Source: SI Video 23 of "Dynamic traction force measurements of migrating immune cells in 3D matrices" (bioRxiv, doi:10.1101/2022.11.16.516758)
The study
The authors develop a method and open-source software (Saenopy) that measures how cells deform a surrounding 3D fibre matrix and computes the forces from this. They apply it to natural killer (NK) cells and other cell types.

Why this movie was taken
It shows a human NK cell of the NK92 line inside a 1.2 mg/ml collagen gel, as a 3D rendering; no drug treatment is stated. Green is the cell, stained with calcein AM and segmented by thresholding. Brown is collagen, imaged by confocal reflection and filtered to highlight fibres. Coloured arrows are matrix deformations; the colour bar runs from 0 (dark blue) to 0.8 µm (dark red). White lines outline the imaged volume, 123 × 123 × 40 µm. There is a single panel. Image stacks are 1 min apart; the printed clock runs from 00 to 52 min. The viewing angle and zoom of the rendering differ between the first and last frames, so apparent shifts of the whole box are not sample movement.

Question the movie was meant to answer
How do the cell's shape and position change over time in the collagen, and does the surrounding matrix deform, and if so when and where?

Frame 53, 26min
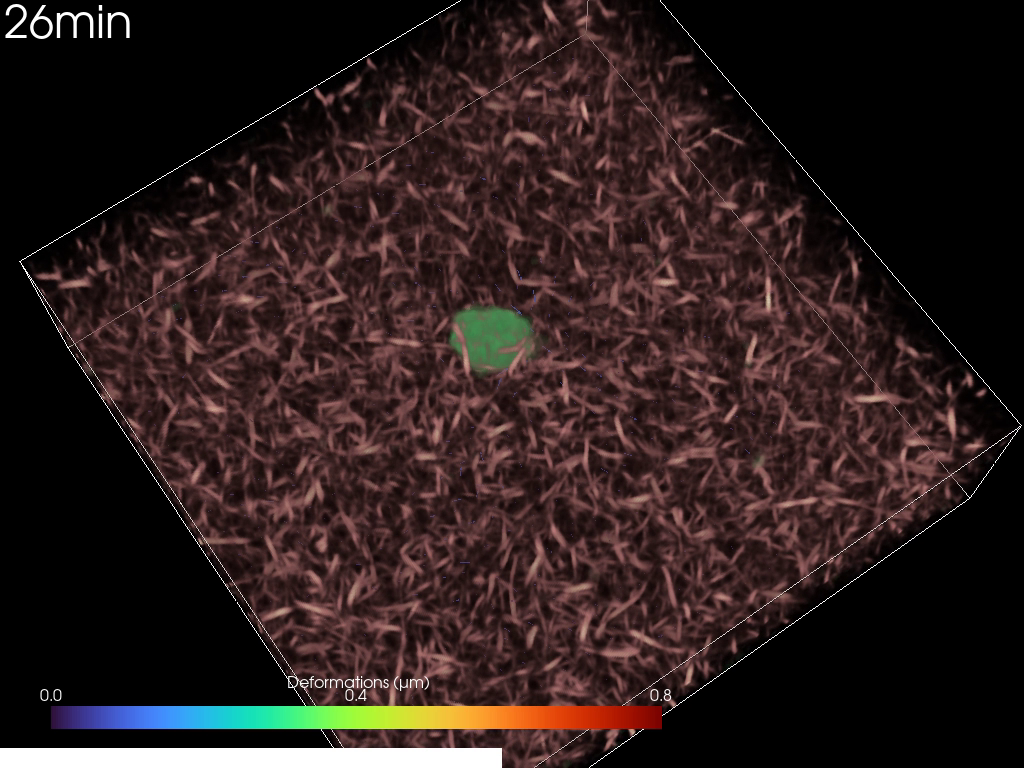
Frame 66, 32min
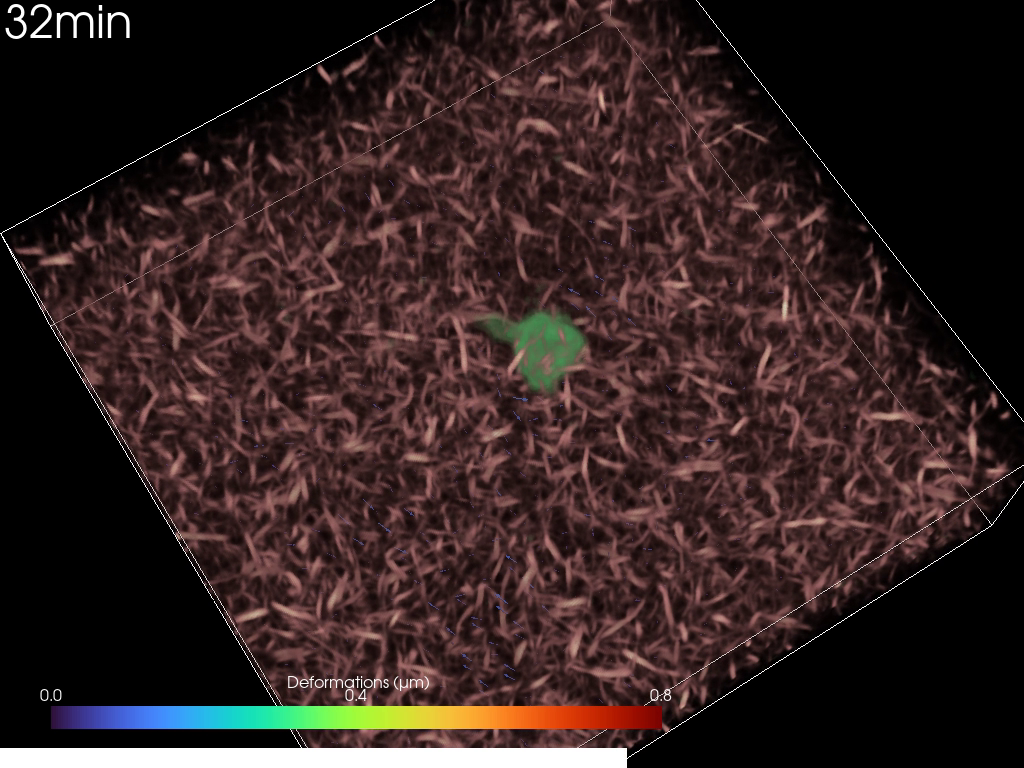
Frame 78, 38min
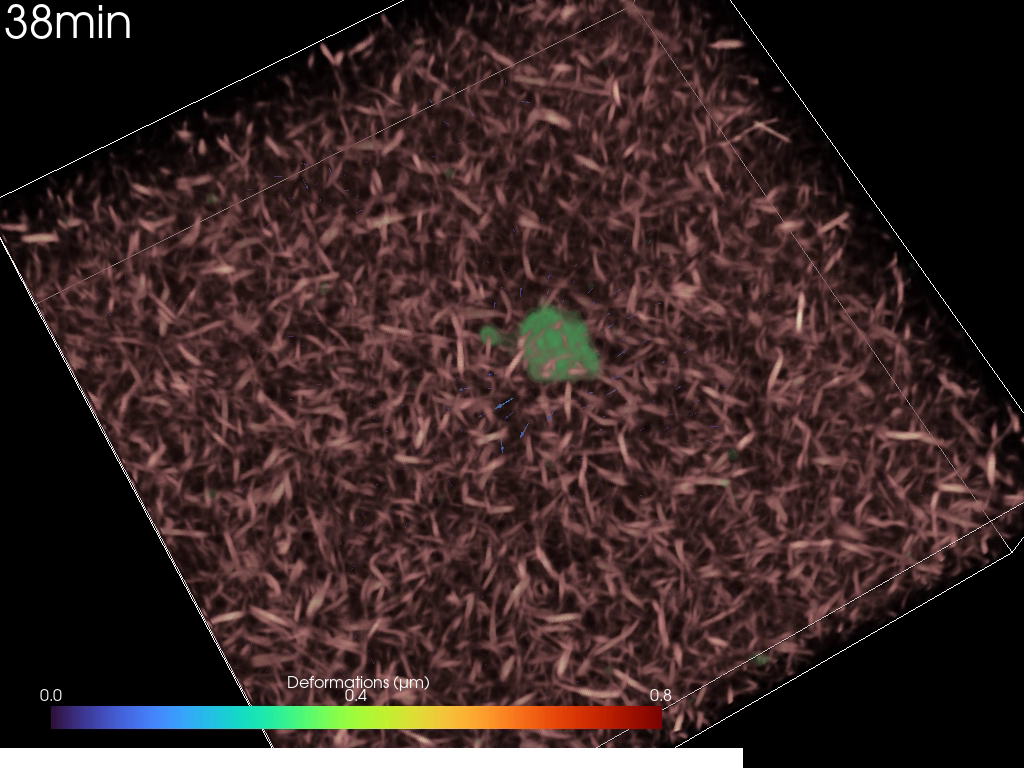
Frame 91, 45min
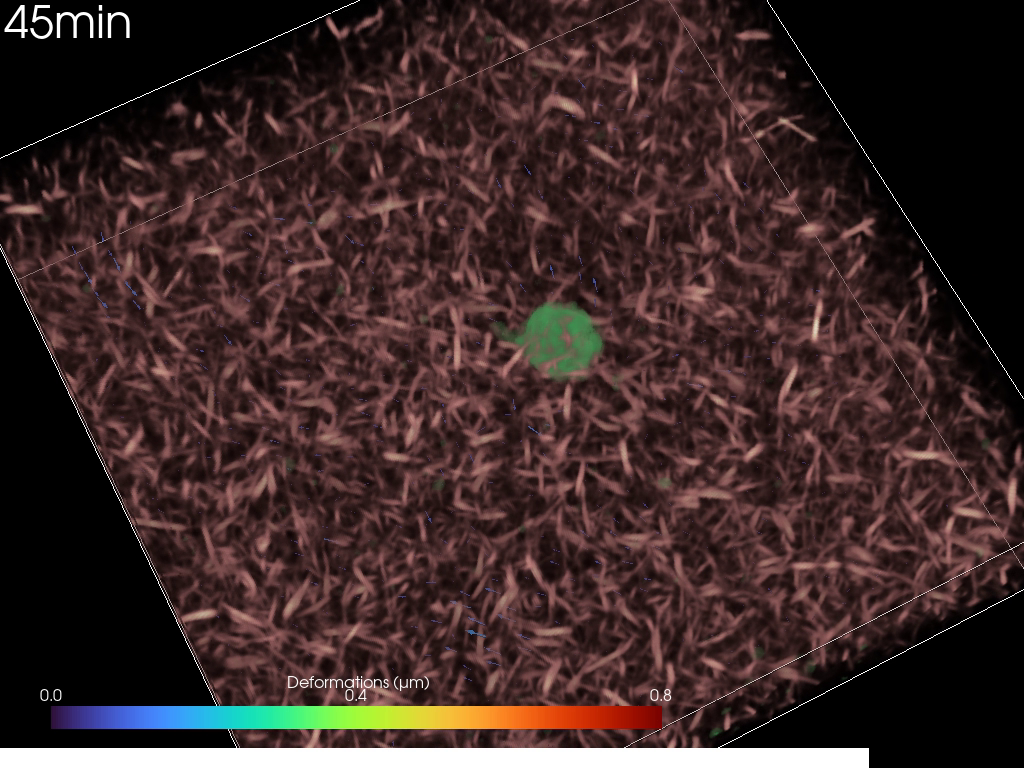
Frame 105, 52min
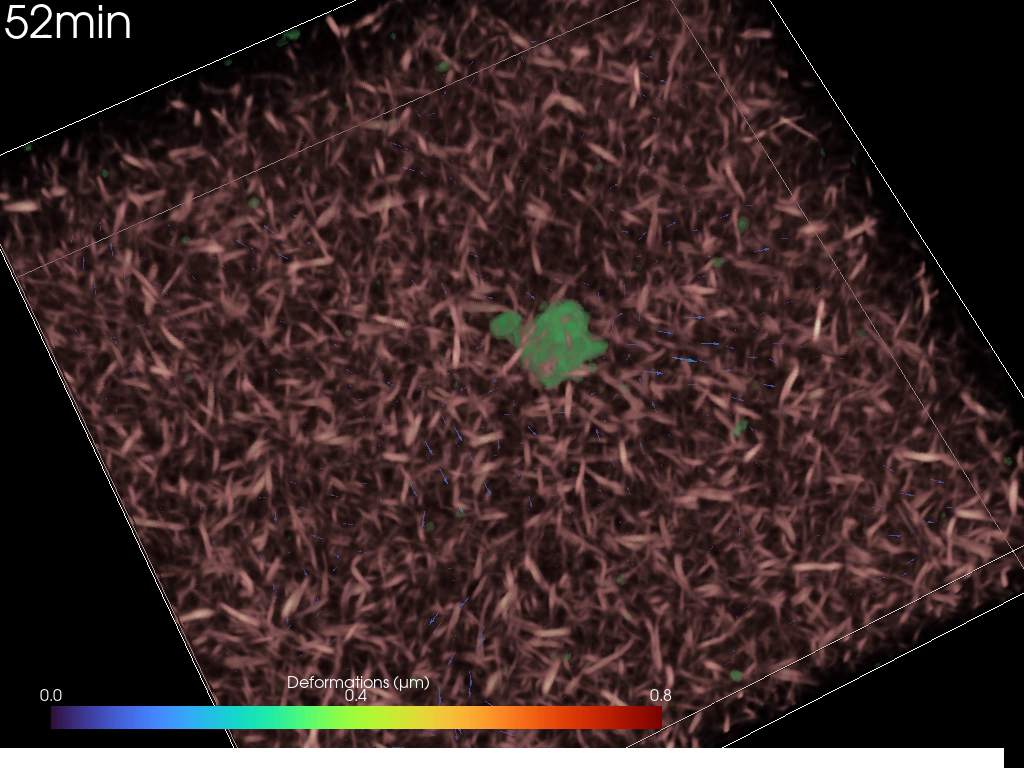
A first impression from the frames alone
The retained tail empties and refills repeatedly for about 20 min after the crossing. Seen: the tail is a thin strand at 31–34 min, a separated-looking knob at 38 and 40 min, almost gone at 41 min, a rounded knob at 43 min, faint at 45–46 min, filled at 47 min, faint at 49 min and a knob at 50 and 52 min, always at nearly the same place among the fibres. A simple trailing rear should retract once and disappear. Inference: cytoplasm is shuttling through a narrow neck as cortical tension shifts between body and rear; blebbing of a trapped rear, or repeated re-extension into the channel already opened, could look the same. The thresholded surface can hide a thin neck, so apparent gaps do not prove separation.

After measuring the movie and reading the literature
Immune cell's tail shrinks and reappears after squeezing through
In one natural killer cell that had squeezed through a gap in a collagen gel, the rendered tail nearly vanished and came back three times in about 12 minutes, which may be ordinary bubbling of the cell surface but cannot be cleanly separated from the way the movie was thresholded.

The tests that would decide this cannot be run: there is no raw calcein, no sampling faster than a minute in this cell, no membrane marker. What follows is one cell, seen through a thresholded rendering.

The NK92 cell squeezes between collagen fibres at about 27-30 min and a small piece of its rear stays behind. The first reader said this tail empties and refills. The rendered image does show that. Each stack is displayed twice, leaving 22 independent time points. With the camera rotation removed (5, 21), tail signal dropped below 4 three times, at 40-41, 45-46 and 49 min, and each time returned above 16, at 43, 47 and 50 min (15). The rest of the cell varied by 13%. The knob returns within roughly 2 µm, closer to the body later (21). There is no detectable rhythm or memory between stacks (15). At its lowest the tail is almost absent, so continuous retention is not shown.

How much of this is the cell? The supplement states Yen thresholding and intensity-dependent transparency (6, 12), which can make a dim structure blink. Several measurements point that way. Five of the six fullest-tail stacks have more background specks than the median, against one of the five emptiest (25). A stricter speck count correlates with the tail at +0.43 (15). Tail and body outline change together, +0.64 (25), and SI Video 22 shows stacks where the whole rear turns flat and bright (31). Against flicker as the full account, the second speck count explains little in a log fit, and body area and edge measures explain no more than chance (25, 37). I put real shape change at about 50% and flicker at 35%.

The DIC movie, free of thresholds, shows another NK92 cell with many lobes and a rear that passes from taper to knob and back over minutes (16, 20), but more slowly (30) and without emptying and refilling. SI Videos 20 and 24 show simple rear shortening (32, 18). So one of four other movies resembles the finding, and it shares the rendering problem.

If the change is real, ordinary blebbing or brief re-extension at the rear would suffice (inference). Cytoplasm pumped through a neck is untested; the opposite change of body and tail that it predicts was not seen, although that test is weak for so small a tail.

The passages I read and Fig. 2 do not report or plot the tail (4, 12, 17, 29); NK figures S5, S6, S12 and S17 were not opened. Nearest opened papers describe T cells that bleb when the uropod is lost (38) and blebbing as a cyclic process (39); a review says blebs are usually suppressed at the rear (36). What is left as new is only the setting, in one cell.

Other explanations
Threshold or rendering flicker of a dim thin tail: about 35% as main cause, very likely a contributor. For: Yen thresholding and intensity-dependent transparency are stated in the SI (6, 12). Specks above threshold tend to accompany a full tail (5 of 6 full, 1 of 5 empty stacks above median; 25); a stricter speck count correlates with tail at +0.43, p 0.047 (15). Tail differences follow body area (+0.64, p 0.002) and the rest of the cell (+0.56, p 0.008); tail level follows unconnected bottom protrusions (+0.61, p 0.003) (15, 25). Against: the second speck count is weaker (levels +0.34, p 0.12; differences +0.29, p 0.20; log-log R2 0.04; 25); specks do not follow body area (25); body edge measures show nothing (37); in SI Video 22 rear and body differences are unrelated (-0.01, crude; 37). All p values are uncorrected for many tests, and these controls use the thick body, which is insensitive to small threshold changes.
Cytoplasm shuttling through a neck between body and tail: about 6%. Its predicted opposite change was not seen; the sign came out the other way (15, 25). Projected area is not volume and the tail is small, so the test is weak.
Severed fragment, or collagen overlying the neck: about 9%. Tail is joined again in stacks 39, 44, 47 (2, 11), against permanent severing; fibres do cross the neck.
Camera drift and repeated frames are excluded as the cause (3, 5, 21).

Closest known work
Nearest opened: PMC2808253 (passages opened, 38): nocodazole-treated T cells lose a stable uropod and migrate by blebbing through RhoA/ROCK; same bleb-versus-uropod behaviour in lymphoid cells, but drug-induced and not a rear knob after a gap. Its reference list names Bornens 1989 and Paluch 2005 (cortical shape oscillations), the nearest precedents by title for shuttling; neither opened.
PMC4632591 (passages opened, 39): model of blebbing as cyclic expansion and retraction with narrow necks; generic, not at a cell rear.
PMC9337749 (passages opened, 36): bleb review; blebs are usually suppressed at the rear by linkers such as ezrin, which counts mildly against rear blebbing here.
PMC11068741 (abstract only, 22): THP-1 monocytes blebbing in channels with rear myosin contraction. PMC6863396 (abstract only, 26): rear retraction in 3D matrix by caveolae. PMC3808352 (abstract only, 26): neutrophil uropod-retraction defect.
Left as new: only the setting, a repeatedly vanishing rear knob behind a collagen gap in one NK92 cell, and that only in a thresholded rendering. Nothing matching was found in the open literature searched.

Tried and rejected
Body versus tail opposition: levels unrelated in the first segmentation, differences positive in the fixed-box measure (11, 15, 25). Speck counts as threshold proxy: mixed, one +0.43 (15), one +0.34 (25), so flicker is not rejected. The 'speck' count of a check (+0.53 levels, +0.77 differences with tail) was discarded: the colour bar was taken for the cell, so it mainly counts whole-cell green, tail included; it still points to common change. Edge hardness: no relation (37). Right-hand protrusions: unrelated to the tail (25). DIC rear area (30) captures only the tip. SI Video 22 rear measure fails in at least frame 32, where the body mask swallowed the rear (37). Periodicity: none (15).

